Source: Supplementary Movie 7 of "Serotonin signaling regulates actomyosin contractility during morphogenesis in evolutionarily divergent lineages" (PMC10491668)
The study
The authors alter serotonin synthesis and serotonin receptors in Drosophila embryos and film the ectoderm during germ-band (axis) extension, when the tissue narrows dorsoventrally and lengthens anteroposteriorly.

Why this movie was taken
It combines a change in the serotonin-making enzyme Trh (tryptophan hydroxylase) with loss of the receptor 5HT2A. Four rows, top to bottom: control; Trh++ (Trh overexpression); 5HT2A-/- (null mutant); 5HT2A-/- Trh++ (both). The bottom label reads "+/-" in the last frame, but the file description gives -/-. Left column: sqh::mCherry, the Myosin II regulatory light chain. Right column: Ecad::GFP (E-cadherin), marking cell outlines. Both are greyscale. In the paper, vertical junctions are the dorsoventrally oriented ones. Live 100X imaging; each frame is a maximum projection of 10 apical planes 0.5 µm apart, every 15 s. Printed clock -05:00 to 20:00 (min:sec); what time zero marks is not stated for this movie. Scale bar 10 µm.

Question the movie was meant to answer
How do the level and distribution of Myosin II, at junctions and over the apical cell surface, compare between the four genotypes over time?

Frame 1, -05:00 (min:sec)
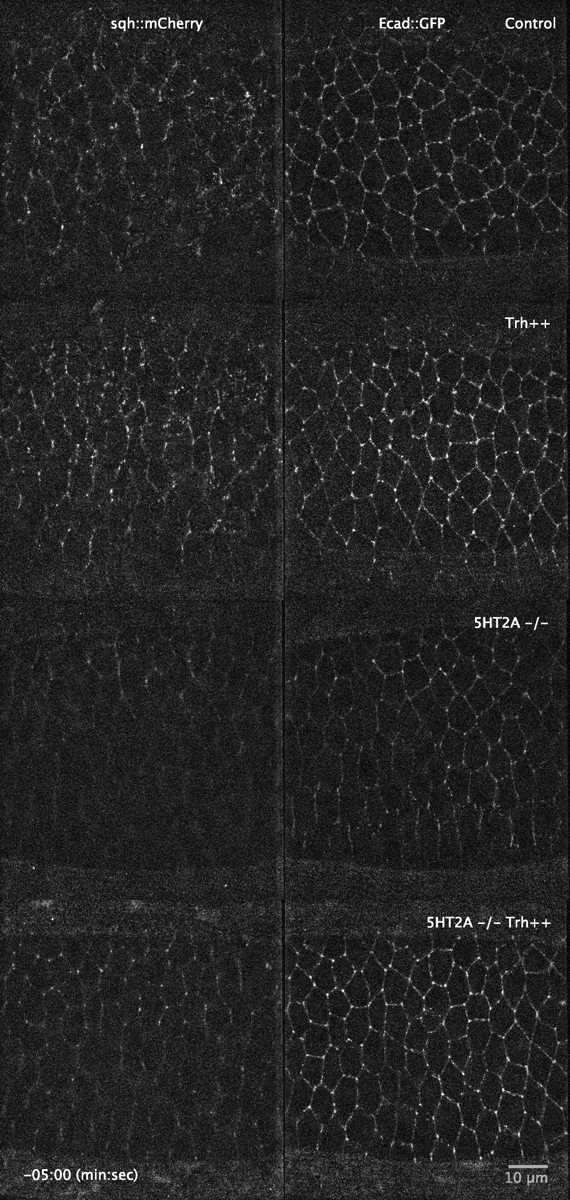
The ectoderm is a one-cell-thick sheet whose cells are joined by E-cadherin junctions. Myosin II pulls on actin in two apical pools: a junctional pool, and a medial meshwork that contracts in pulses under the free surface. In normal extension, Rho1 and Rok activate Myosin II, which is enriched on vertical junctions; these shrink and cells swap neighbours, so the sheet narrows and lengthens. GPCR signalling helps set Myosin II activity. The experiment asks whether extra serotonin synthesis raises Myosin II, and whether any rise needs 5HT2A.

The cells are still stretched dorsoventrally, least in control and most in the two receptor-loss genotypes, where Ecad::GFP shows long cells near one edge. In other work the invaginating mesoderm pulls ectoderm cells into this shape early in extension (PMC11081494), so these embryos are probably near onset but not at exactly the same stage or position. Control cells carry Myosin II in broken junctional segments and, in one region, as medial speckles. Trh++ cells hold a similar average amount, but more of it in bright chains along vertical junctions. 5HT2A-/- cells show very little, and double-genotype cells only faint junctions and spots, many at vertices. The double's E-cadherin is as strong as control, so its weak Myosin II is probably not just poor focus; in 5HT2A-/- E-cadherin is dim as well. One embryo per genotype at one moment cannot settle this.

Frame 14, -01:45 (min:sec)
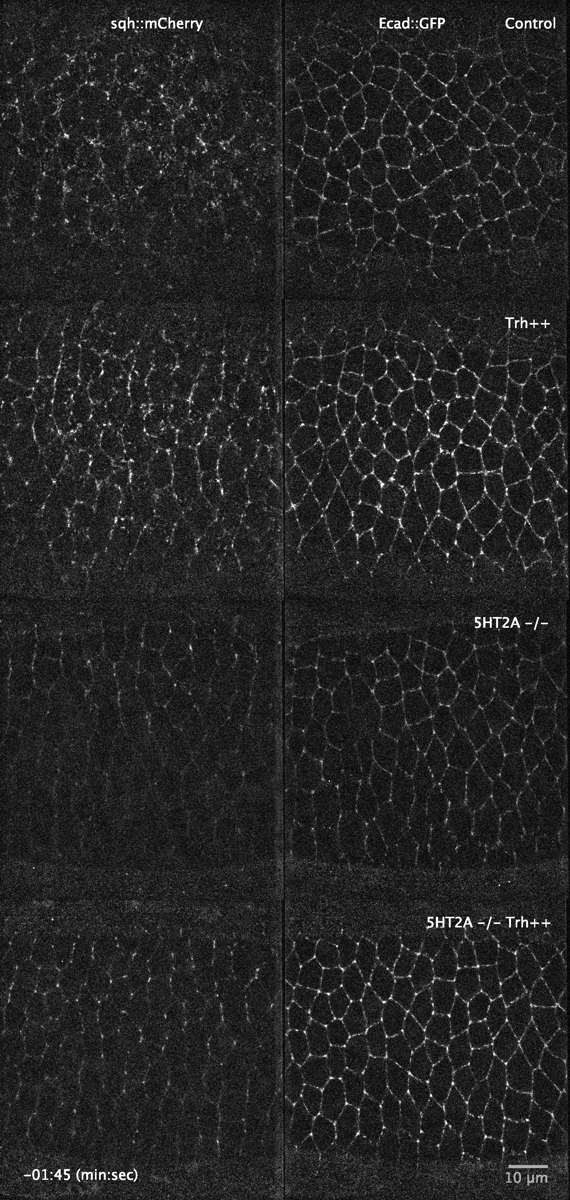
The sheet is already converging and extending while Myosin II builds up on vertical junctions. Over these minutes control and Trh++ tissue narrows by roughly 3% per minute and lengthens by 2–3% per minute, while 5HT2A-/- and the double lengthen at about 1% per minute. Much of this is cells rounding up from their dorsoventral stretch, since E-cadherin outlines remain mostly polygonal with no obvious wave of neighbour exchange.

Trh++ cells show the clearest junctional gain: vertical Myosin II rises by about half, and broken segments join into longer chains running through several contacts. Control cells gain about a fifth there, in less continuous chains, but their medial speckle is at least as abundant as in Trh++ and brightens and fades over tens of seconds, as expected of pulsing actomyosin. Extra Trh is therefore first visible as a junctional difference, not a medial one.

5HT2A-/- and double-genotype cells gain only thin vertical lines and spots, with little medial signal. Planar bias can therefore begin without this receptor while the amount stays low, consistent with serotonin acting largely through 5HT2A, probably via Rho1–Rok. Their cells remain more stretched than control, so a stage difference is a real alternative.

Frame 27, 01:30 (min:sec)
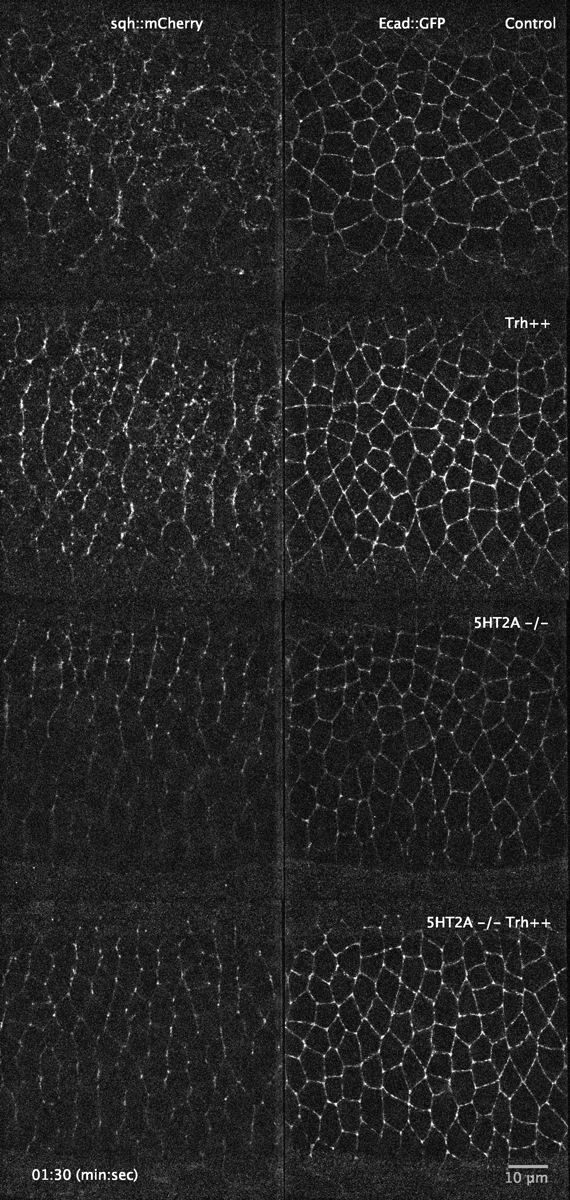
Myosin II is shifting from scattered segments into supracellular cables, and the Trh++ ectoderm leads at its junctions. Its cells now link bright vertical junctions into nearly unbroken chains several cells long, with about 40% more Myosin II on vertical contacts than control. In other work on this tissue, tension along aligned junctions helps retain Myosin II, which may reinforce such cables once they form. Medial clusters flicker between the cables, but their average amount is no higher than in control, whose cells also build chains, mainly in one part of the field. So far extra Trh goes with a junctional gain only.

5HT2A-/- cells gain thin vertical lines confined mostly to one side of the field. Double-genotype cells form more regular vertical chains, but these stay well below Trh++ and medial Myosin II remains sparse. Polarised recruitment thus proceeds without the receptor, probably through separate planar cues such as Toll receptors, while 5HT2A appears to set its amount. The double's slight lead over 5HT2A-/- could be residual serotonin signalling or embryo differences.

In Trh++, some E-cadherin vertices have drawn close together, suggesting early junction shrinkage, while cells on average have lost about half of their dorsoventral stretch.

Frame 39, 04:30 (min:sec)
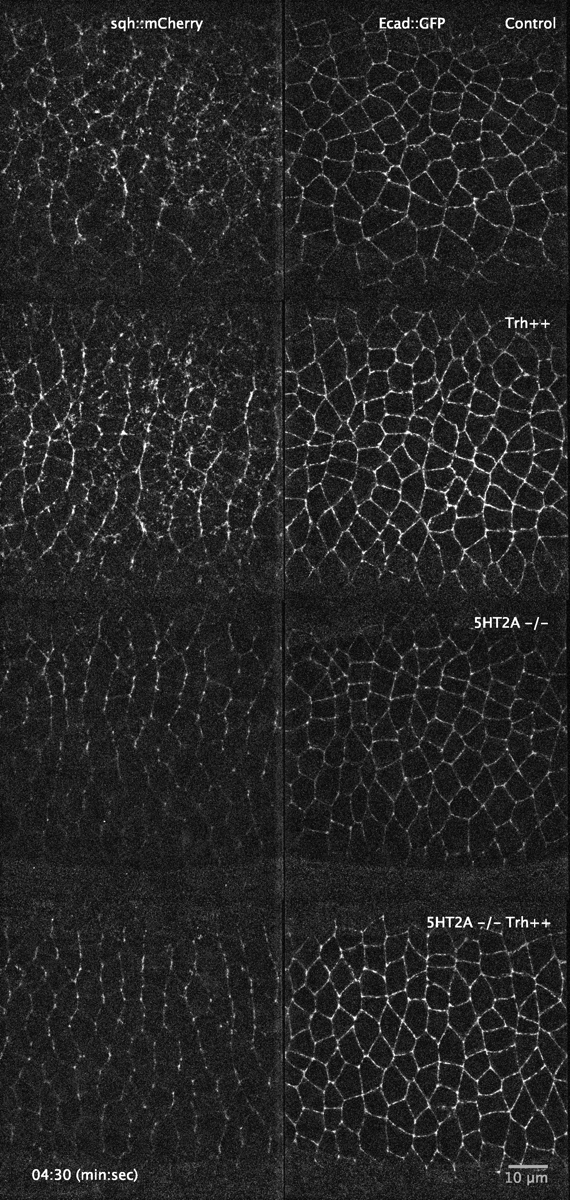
The ectoderm is now remodelling junctions as tension builds. In Trh++ and control, E-cadherin outlines lose their even honeycomb: some short vertical contacts shrink until several vertices nearly meet, while other cells become irregular. One Trh++ contact about 3 µm long at 02:30 has shortened nearly to a point by 04:30, the first half of a neighbour exchange, as expected if Myosin II shortens vertical junctions.

Trh++ cells keep the strongest junctional Myosin II. Their vertical cables break up and re-form, so a cable is probably a continually renewed contractile assembly, not a fixed structure. Control medial Myosin II flares and subsides at about the same average level as in Trh++, and more of it now lies along vertical junctions, but in shorter chains.

5HT2A-/- and double cells also keep gaining: their vertical lines strengthen by about 30% and 15% in these three minutes, yet remain thin, vertical and almost without medial signal. Receptor loss therefore slows and limits junctional loading instead of stopping it. These embryos narrow almost as fast as the others, at 3–4% per minute, but lengthen more slowly, at 1.5–2% per minute against 2.5–3.5% in control and Trh++. Their cells still look earlier in shape, so delay and lower Myosin II cannot yet be separated.

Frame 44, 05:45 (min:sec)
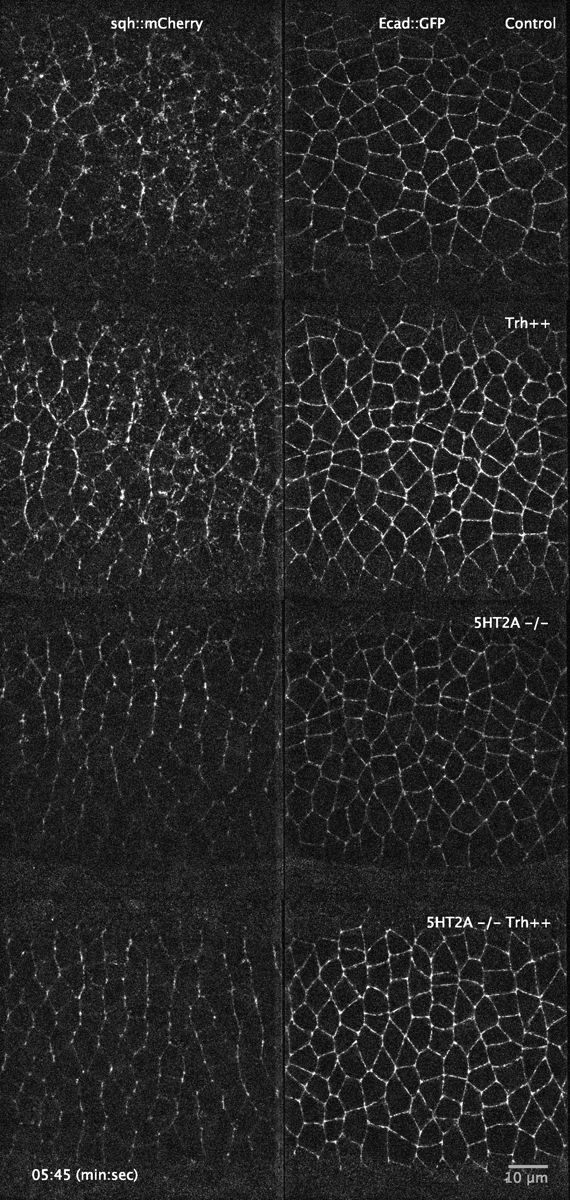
Control cells are loading their junctions while Trh++ cells redistribute Myosin II. Over this minute vertical Myosin II rises by about a fifth in control, on both sides of the field, and barely changes in Trh++, so the junctional gap narrows for now. In Trh++, vertical cables stay strong on one side of the field, but several on the other have thinned or broken while medial clusters there remain dense. Control medial speckle is similarly concentrated on one side, but its junctional chains are not weaker there. The two pools therefore need not trade off: pulsed medial actomyosin may be exchanging material with junctions, or position in the tissue may set the balance. Average medial Myosin II is about the same in the two genotypes, so extra Trh still shows mainly at vertical junctions, where planar bias is kept.

5HT2A-/- and double-genotype cells keep thin, beaded vertical lines with almost no medial flaring, so receptor loss seems to reduce both pools and the medial one most.

E-cadherin outlines in Trh++ show vertices crowded around very short contacts. The vertical contact that had nearly closed at 04:30 has now lost its two cells' shared edge, leaving four cells meeting at a point, so junction shrinkage can be followed to its end.

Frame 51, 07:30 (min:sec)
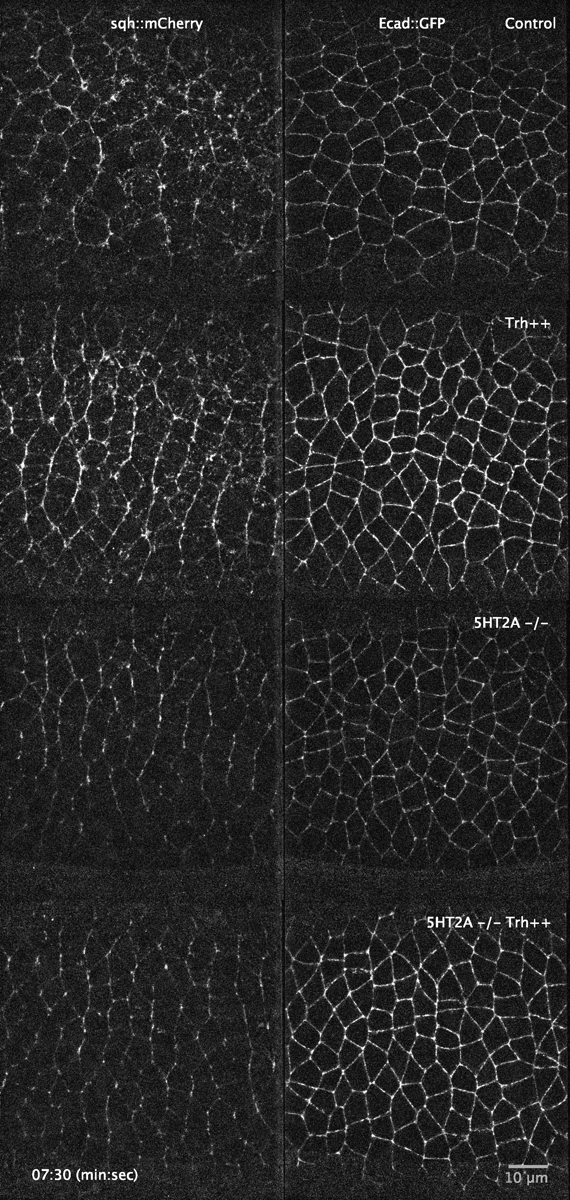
The Trh++ ectoderm has moved Myosin II back into its junctional pool. On the side where vertical cables had thinned and medial clusters dominated, aligned chains have re-formed over about a minute and medial speckle has become sparser, so cables now span most of the field. The earlier split between the two sides was therefore at least partly a passing phase, not a fixed difference in tissue position. Medial clusters probably feed or coalesce onto vertical junctions, though local assembly there by Rho1–Rok would look the same.

Control cells flare medially near 06:15 and settle again, with only short stretches of junction strongly loaded.

5HT2A-/- and double-genotype cells keep thin vertical lines with no comparable medial flare or surge, so extra Trh still fails to restore either pool without the receptor.

Neighbour exchange is going through in Trh++: where four cells met at 05:45, the dorsal and ventral cells now touch across a short new contact. In control, a shrinking vertical contact has reached the same four-cell point. The sheet lengthens at about 2–3% per minute in these two genotypes and a little under 2% in 5HT2A-/- and 2% in the double, so receptor loss slows extension modestly without stopping it.

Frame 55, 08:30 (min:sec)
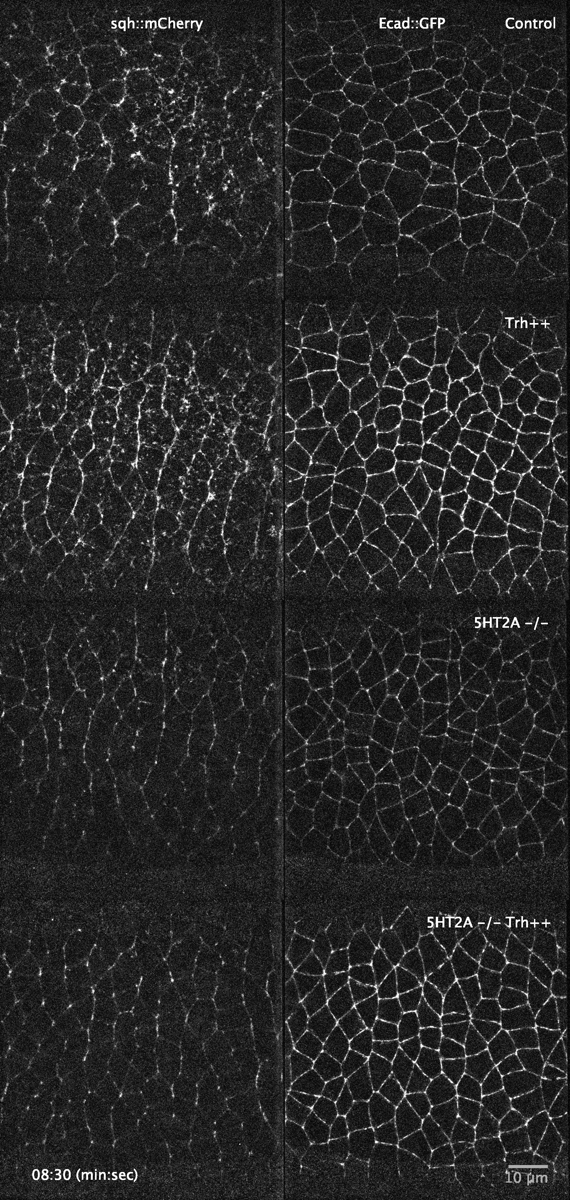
Medial Myosin II has flared again in the Trh++ ectoderm: clusters spread under the apical surface between the vertical cables within a minute, mainly on one side of the field. The cables persist but look more beaded, particularly where clusters are dense. The shift toward junctions at 07:30 was therefore a phase of pulsing, not a lasting transfer. Overlap of both pools suggests repeated local assembly and turnover, although flow from clusters to junctions remains possible.

Control cells also flare medially on one side, by a similar amount, while a vertical chain beside them strengthens, so the two pools can rise together. In 5HT2A-/- and the double, the thin vertical lines persist without a comparable flare. Extra Trh still gives no visible rescue without the receptor.

In Trh++, one exchange is now resolving: the new contact between the formerly separated dorsal and ventral cells has grown to about 2 µm and runs along the anteroposterior axis, the direction in which the tissue lengthens. Elsewhere a crumpled contact among small cells becomes straighter, probably as slack membrane is pulled taut or removed, and several cells still meet near one crowded vertex, so other rearrangements remain unfinished.

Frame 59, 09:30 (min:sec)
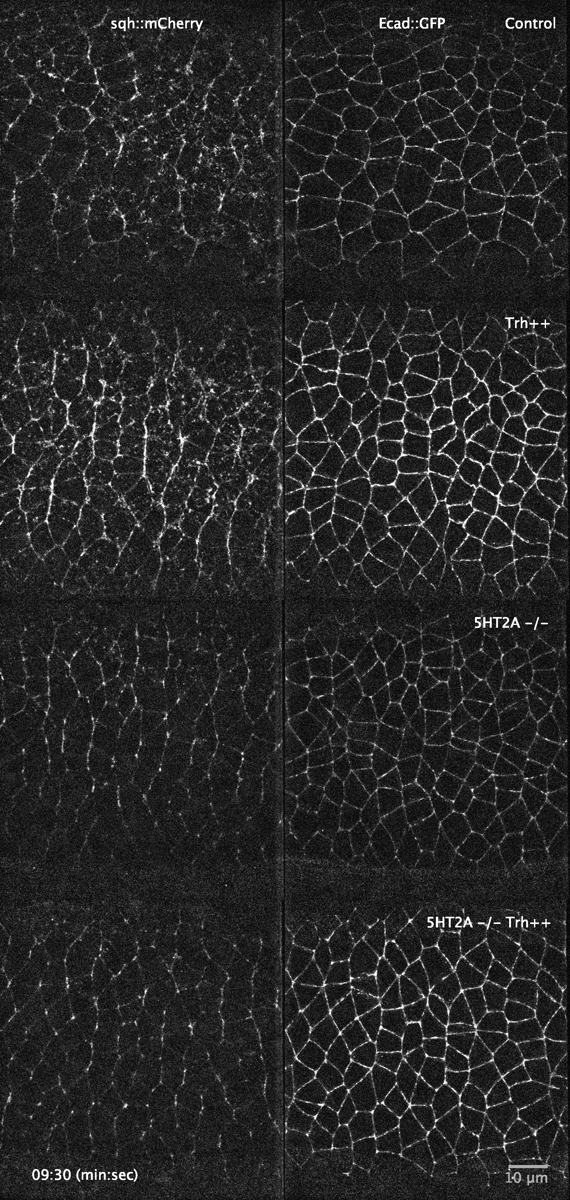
Medial Myosin II in the Trh++ ectoderm is subsiding again while its vertical cables strengthen. From its peak at 08:45 the cluster signal thins, and several beaded lines consolidate into thicker, more continuous chains, though clumps persist between some of them. The sequence resembles 07:30, but the two pools do not rise and fall in regular opposition. Clusters could merge into cables, or each pool could assemble and disassemble locally; these frames cannot separate the two.

Control cells do not make the same shift: their strongest vertical chain breaks into short segments while others keep the overall junctional level unchanged, and medial Myosin II disperses into finer speckle. Extra Trh may therefore help cables persist or rebuild, though one embryo cannot show that. In 5HT2A-/- and the double, Myosin II stays in thin, beaded vertical lines without a flare or matching cable gain, so the receptor requirement still holds.

In Trh++, E-cadherin shows small cells stacked along aligned vertical contacts and one contact still kinked, so any straightening noted at 08:30 was not lasting. The new anteroposterior contact formed at one site is kept, so at least this neighbour exchange is complete.

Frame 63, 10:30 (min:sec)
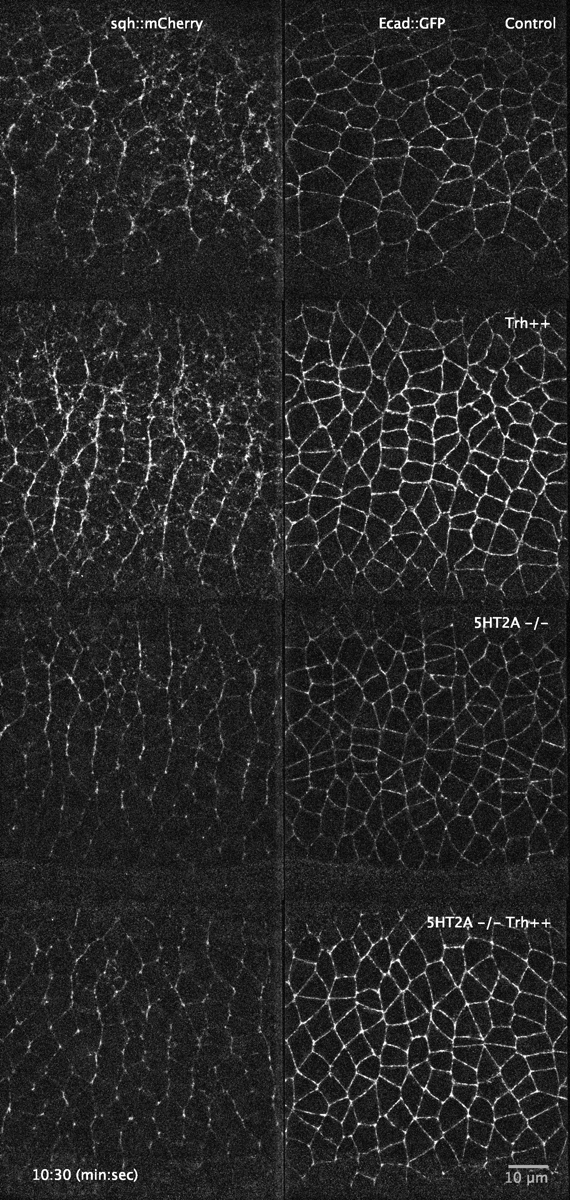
Control cells are turning over their vertical chains without changing how much Myosin II they carry. The chain that had broken up at 09:30 is replaced by new short chains, with coarse medial clusters beside them on the side rich in speckle, while the tissue average stays level in both pools. This weakens my suggestion that extra Trh is what lets cables rebuild: control cables also renew within about a minute, but less Myosin II is engaged and the runs are shorter.

In Trh++, junctional Myosin II stays high with little net change. The thickest cable thins somewhat while neighbouring cables stay strong or fill in. Load is probably being shared among cables as Myosin II turns over. The 5HT2A-/- and double cells keep thin vertical lines with only a few local medial spots, so extra Trh still does not restore either pool; 5HT2A-/- lines have nonetheless strengthened steadily and now match the double's.

E-cadherin in Trh++ outlines small cells stacked in ladder-like columns with aligned vertical contacts, as expected if cables pull them straight. 5HT2A-/- cells form similar ladders and many-cell vertices, so neither needs the high Myosin II of Trh++. In control, four cells meet at one vertex where a vertical contact has closed.

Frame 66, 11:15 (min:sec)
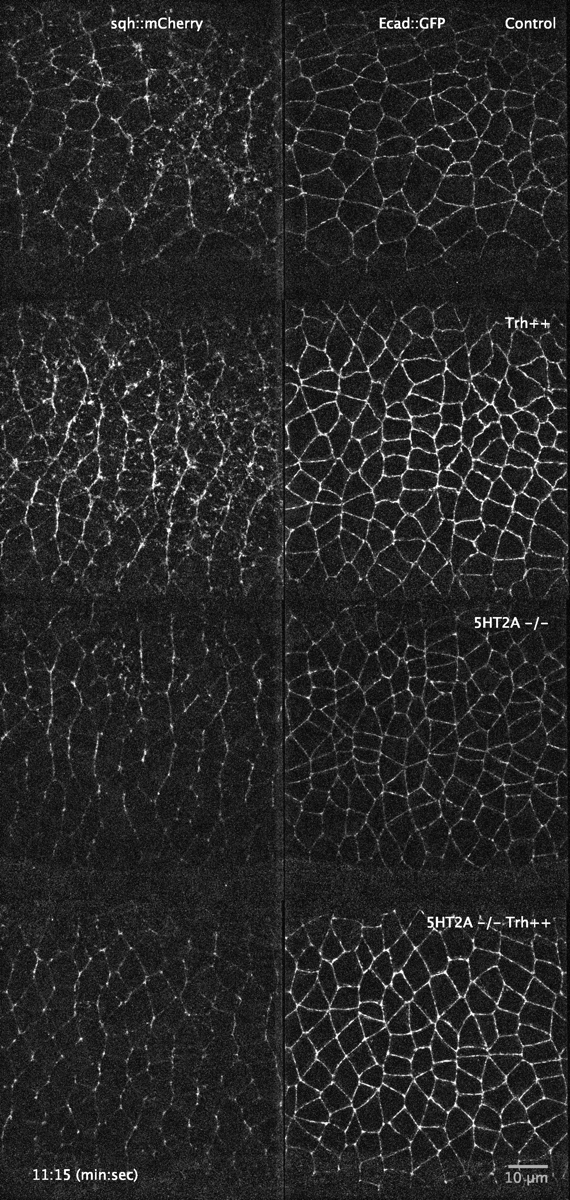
Myosin II in Trh++ cells is being reshuffled locally, without a tissue-wide swing. Over 45 seconds some cables on one side become beaded as clusters spread beside them, but others fill in, and the average on vertical junctions rises slightly instead of falling. Medial Myosin II also edges up and now exceeds control, the first time the medial pool has clearly separated the two genotypes. Extra Trh therefore seems to act on junctions early and on the medial meshwork only later, perhaps as serotonin or Rho1–Rok activity accumulates. The pools overlap too much to show Myosin II moving between them.

Control cells keep short junctional chains that brighten a little, with dense speckle confined to one side and no overall medial gain. In 5HT2A-/- the vertical lines hold, and in the double they fade slightly, without a comparable medial rise, so extra Trh still does not rescue either pool.

In Trh++, E-cadherin ladders persist, but several contacts among nearby small cells are wavy. Tension is therefore probably uneven: medial contraction may shrink cell surfaces faster than slack membrane is removed. A control exchange now completes: the vertical contact that had closed is replaced by a new one, about 2 µm long, joining the dorsal and ventral cells.

